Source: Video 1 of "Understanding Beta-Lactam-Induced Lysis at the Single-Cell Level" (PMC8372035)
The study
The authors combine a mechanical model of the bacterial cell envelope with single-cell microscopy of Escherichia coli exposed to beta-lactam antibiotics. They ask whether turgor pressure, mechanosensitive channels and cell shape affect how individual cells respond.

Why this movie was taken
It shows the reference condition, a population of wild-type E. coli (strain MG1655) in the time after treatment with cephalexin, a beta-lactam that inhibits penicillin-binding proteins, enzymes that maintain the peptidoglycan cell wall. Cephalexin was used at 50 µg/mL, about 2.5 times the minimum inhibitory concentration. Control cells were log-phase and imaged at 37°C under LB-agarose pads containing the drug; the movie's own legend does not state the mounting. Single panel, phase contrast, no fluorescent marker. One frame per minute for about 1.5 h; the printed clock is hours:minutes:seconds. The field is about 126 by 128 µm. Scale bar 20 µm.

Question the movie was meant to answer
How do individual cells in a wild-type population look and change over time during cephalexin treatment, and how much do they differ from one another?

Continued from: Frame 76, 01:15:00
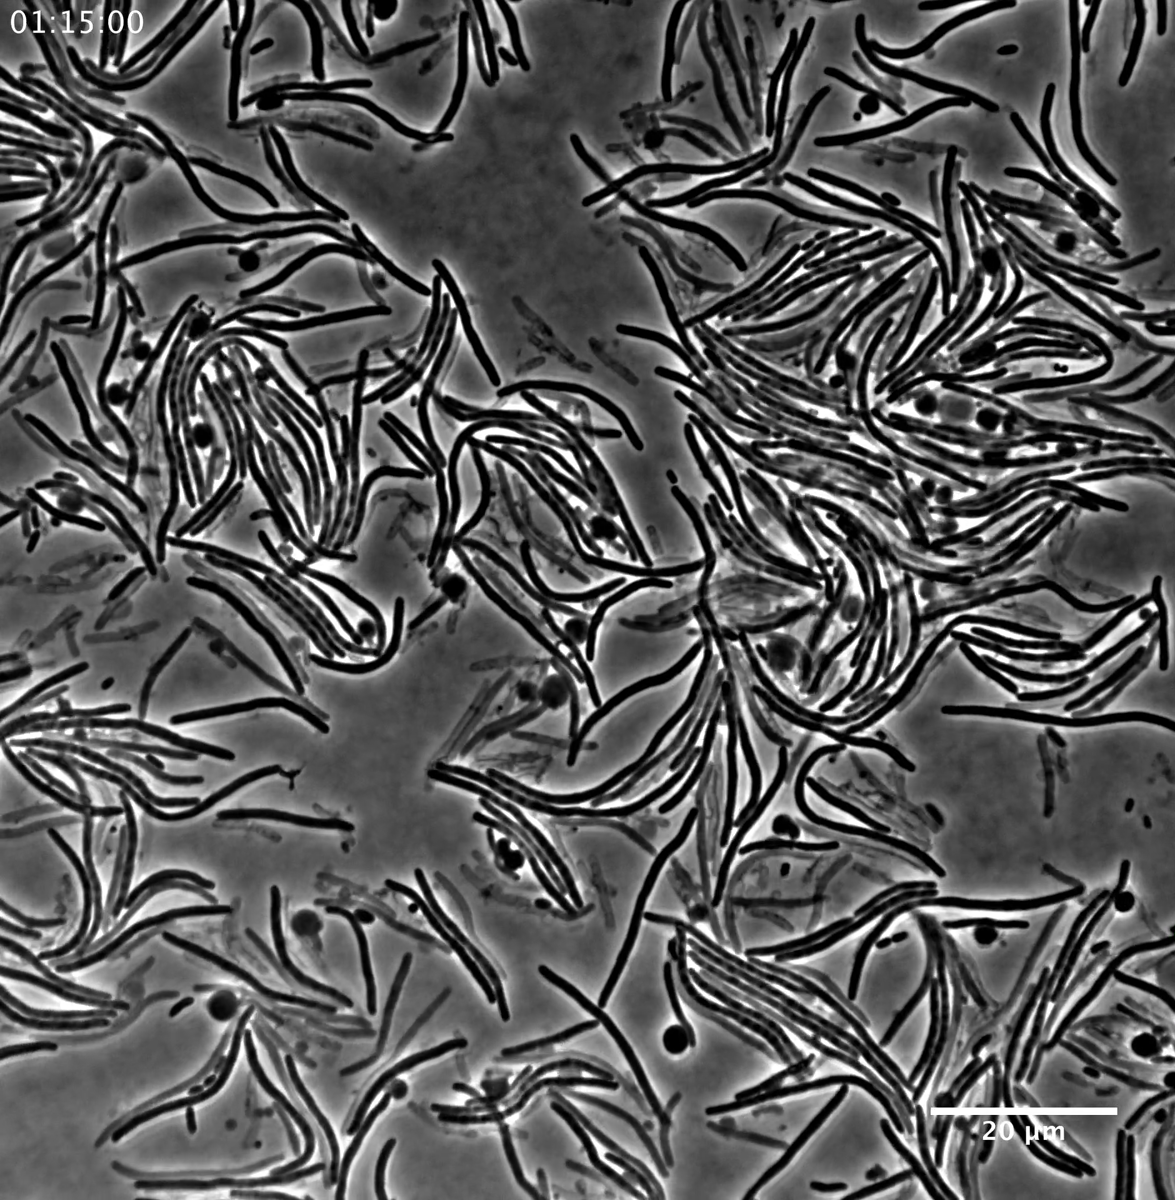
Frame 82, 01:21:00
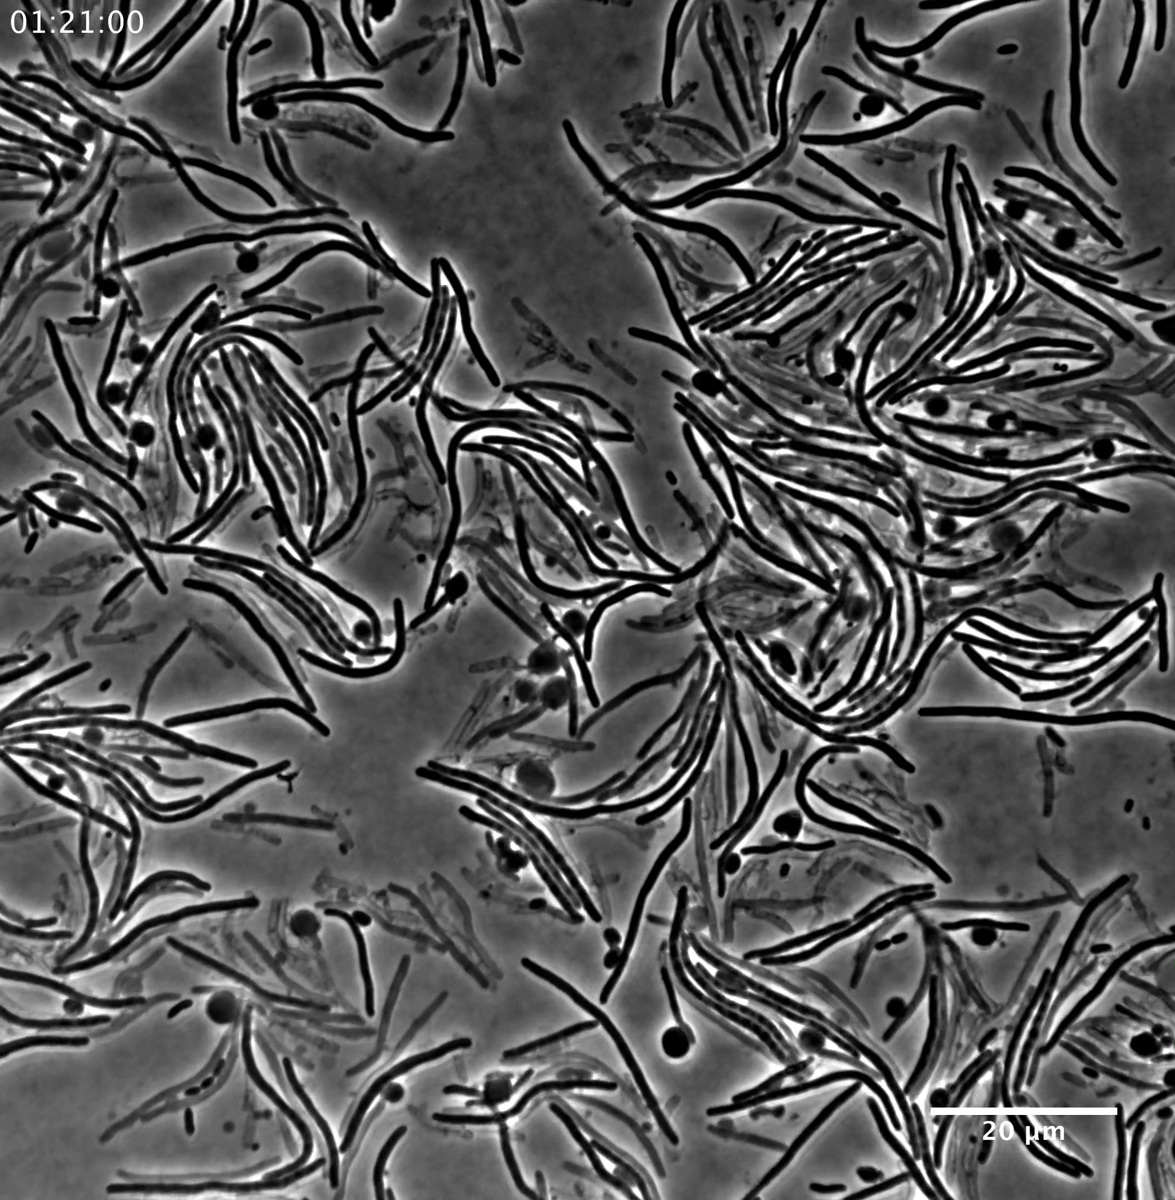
Lysis is pulling further ahead of elongation: whole stretches of the large colony's left side have turned to pale ghosts, and isolated rods are emptying too. A straight rod in the open space at lower left, a nearby side-by-side pair, and the long rod below the right-hand open space all went from dark to pale. Both members of that pair failed within this interval, unlike the earlier side-by-side pairs that lost only one.

Some bulges pass through an intermediate grey stage. At the outer tip of the fan-shaped group, a large round body appeared dark, then greyed over a few minutes without losing its outline. Another, in the large colony, greyed within about a minute. The grey body seen there at 75 minutes has now vanished, so in that cell leakage or dilution probably only delayed collapse, though other greyed bodies still stand.

The isolated rod with the big round bulge still holds its contents after about 15 minutes. Some unbulged rods are still lengthening, so side-wall synthesis persists in a shrinking group of survivors.

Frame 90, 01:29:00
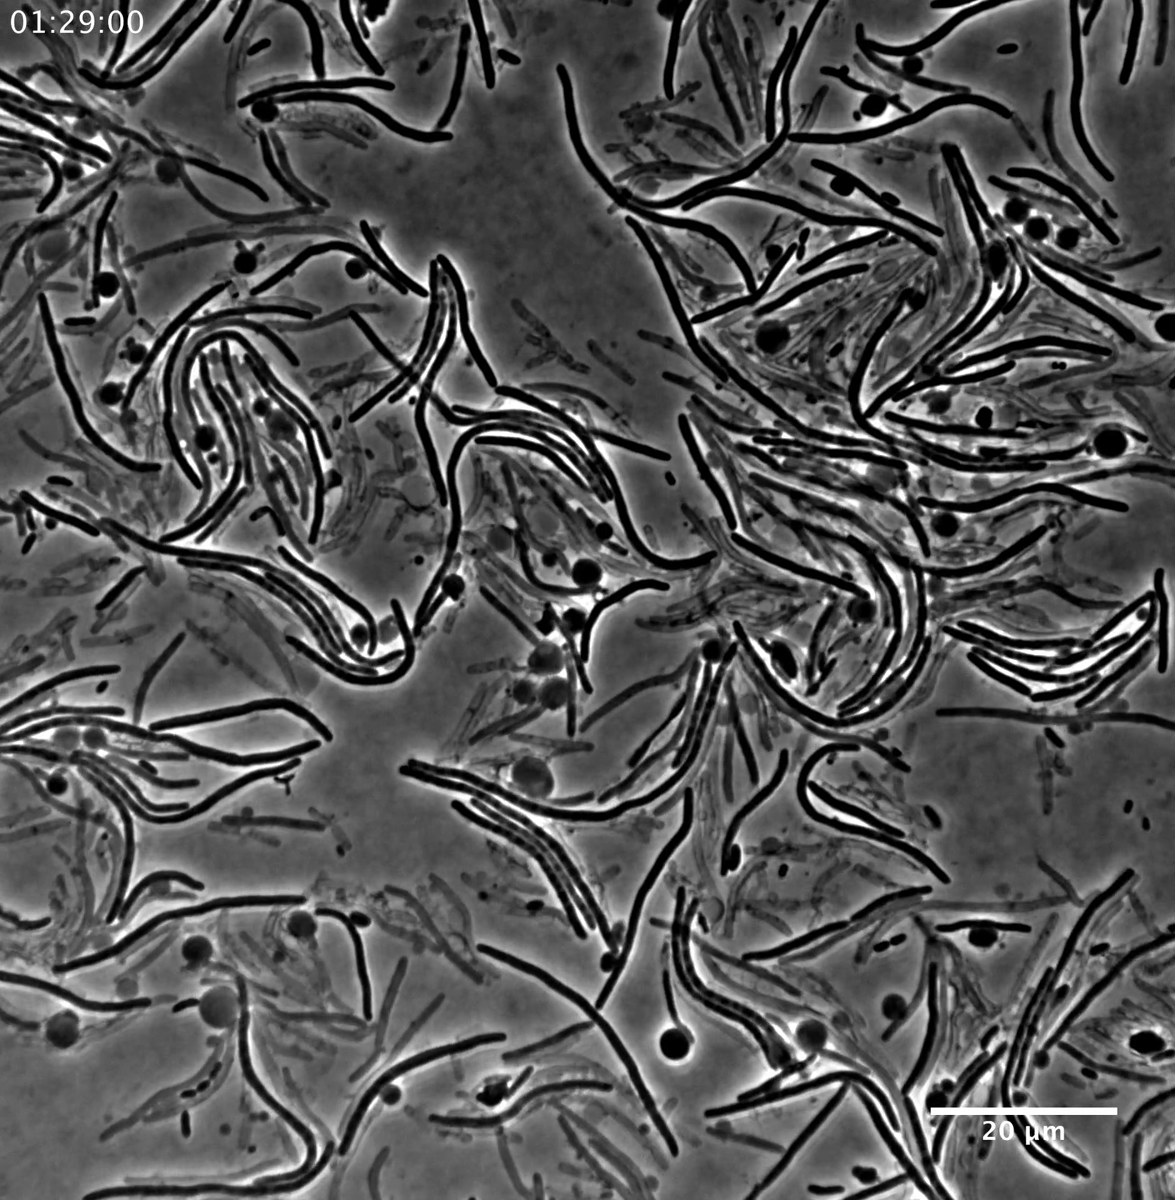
Lysis keeps spreading, but some surviving filaments have not stopped growing. In the large colony, much of the upper-left parallel bundle breaks up at about 85–86 minutes, leaving pale ghosts, a few dark rods and new bulges. A long filament at upper left has paled along its whole length. The long straight rod bordering the right-hand open space is failing from its middle: small blebs appear there at about 86 minutes, and over the last two minutes it pales around that site first, then more weakly toward its ends. Its cytoplasm is probably leaking through that site rather than escaping in one burst.

Bulge fates still diverge. One on the large colony's left edge is gone by 84 minutes, while a round body that formed inside that colony within a minute stays dark for about seven. The isolated rod below holds its bulge after about 23 minutes, so membrane can retain cytoplasm long after the wall opens. At lower left, a large body has swollen and greyed, probably through water entry or partial leakage.

Traceable unbulged rods gained anywhere from almost nothing to roughly 20%, the longest now about 30 µm. The rod that lost its near-midcell bulge 26 minutes ago is still dark and about 20 µm long. Cells therefore differ in how fast they grow as well as in when and how their envelopes fail.

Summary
The *E. coli* wall is a peptidoglycan mesh that resists turgor while enzymes cut and extend it. From other work, cephalexin mainly blocks PBP3, which builds the division septum, so the side wall keeps growing while division stalls (PMC7082316). At 0 min the cells were smooth rods of about 2–5 µm. Most lengthened at nearly constant width with few visible divisions, becoming filaments. Length doubled in roughly 30–40 minutes, and the longest survivors reached about 22 µm by 69 min and 30 µm by 89 min.

Envelope failure began with a bulge at a pinched junction at 22 min; both halves of that cell emptied together at 27 min, leaving a ghost. Membrane and cytoplasm probably pushed through a wall gap, then the membrane ruptured. Several early failures sat at a pinch or near mid-length, pointing to stalled division sites. Failures became more frequent from 42 min. The area of intact, dark cells levelled between about 42 and 60 min and then fell, and by 89 min ghosts filled large parts of the colonies among dark, long survivors. Bulges lasted from under a minute to over 35 minutes, and some greyed, probably through dilution or leakage.

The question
The movie answers this clearly in qualitative terms and partly in quantitative ones. Cells generally filament, and many then bulge, lyse or both (0, 25, 49, 69 and 89 min), as reported for cephalexin on agar pads (PMC7082316). They differ in when they fail, from 27 min to not at all by 89 min; in route, through a bulge, slow fading or direct paling; in bulge lifetime; and in outcome, since some rods lose a bulge and stay intact. Side-by-side neighbours can differ (49 min), whereas joined halves of pinched cells emptied together (27–34 min) or over a few minutes (36–39 min). One-minute sampling can miss brief bulges, and crowding hides many cells, so proportions and bulge sites remain uncertain. Without an untreated population or envelope markers, the movie cannot prove cause, locate the wall gap, or show what turgor or mechanosensitive channels contribute.

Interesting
Bulging seemed to pause growth. One isolated rod stayed near 9 µm while carrying a bulge from 52 to 89 min. Another grew only a few percent in each interval with a near-midcell bulge (44–56 min), lost the bulge at 63 min without lysing, and had reached about 20 µm by 89 min. The bulge may relax turgor or disrupt side-wall synthesis, and resealing may restore both. I am confident of the lengths in these two cells, not of generality. Membrane, wall and membrane-potential dyes, with tracked elongation, would test it.

Lysis became patchy: adjacent rods inside colonies paled within the same intervals (69, 81 and 85–86 min). Inherited wall state, close contact or lost side support could explain this, but so could chance; I am moderately sure of the pattern only. Lineage tracking against randomised lysis times, and comparison with separated cells in microfluidic channels, would help.

A few tiny dark bodies neither grew nor visibly lysed, including several near the right edge (0–89 min). They could be dormant cells, minicells or debris; their stability is fairly clear, their identity is not. DNA and viability stains, then drug washout, would distinguish these and show whether any regrow.

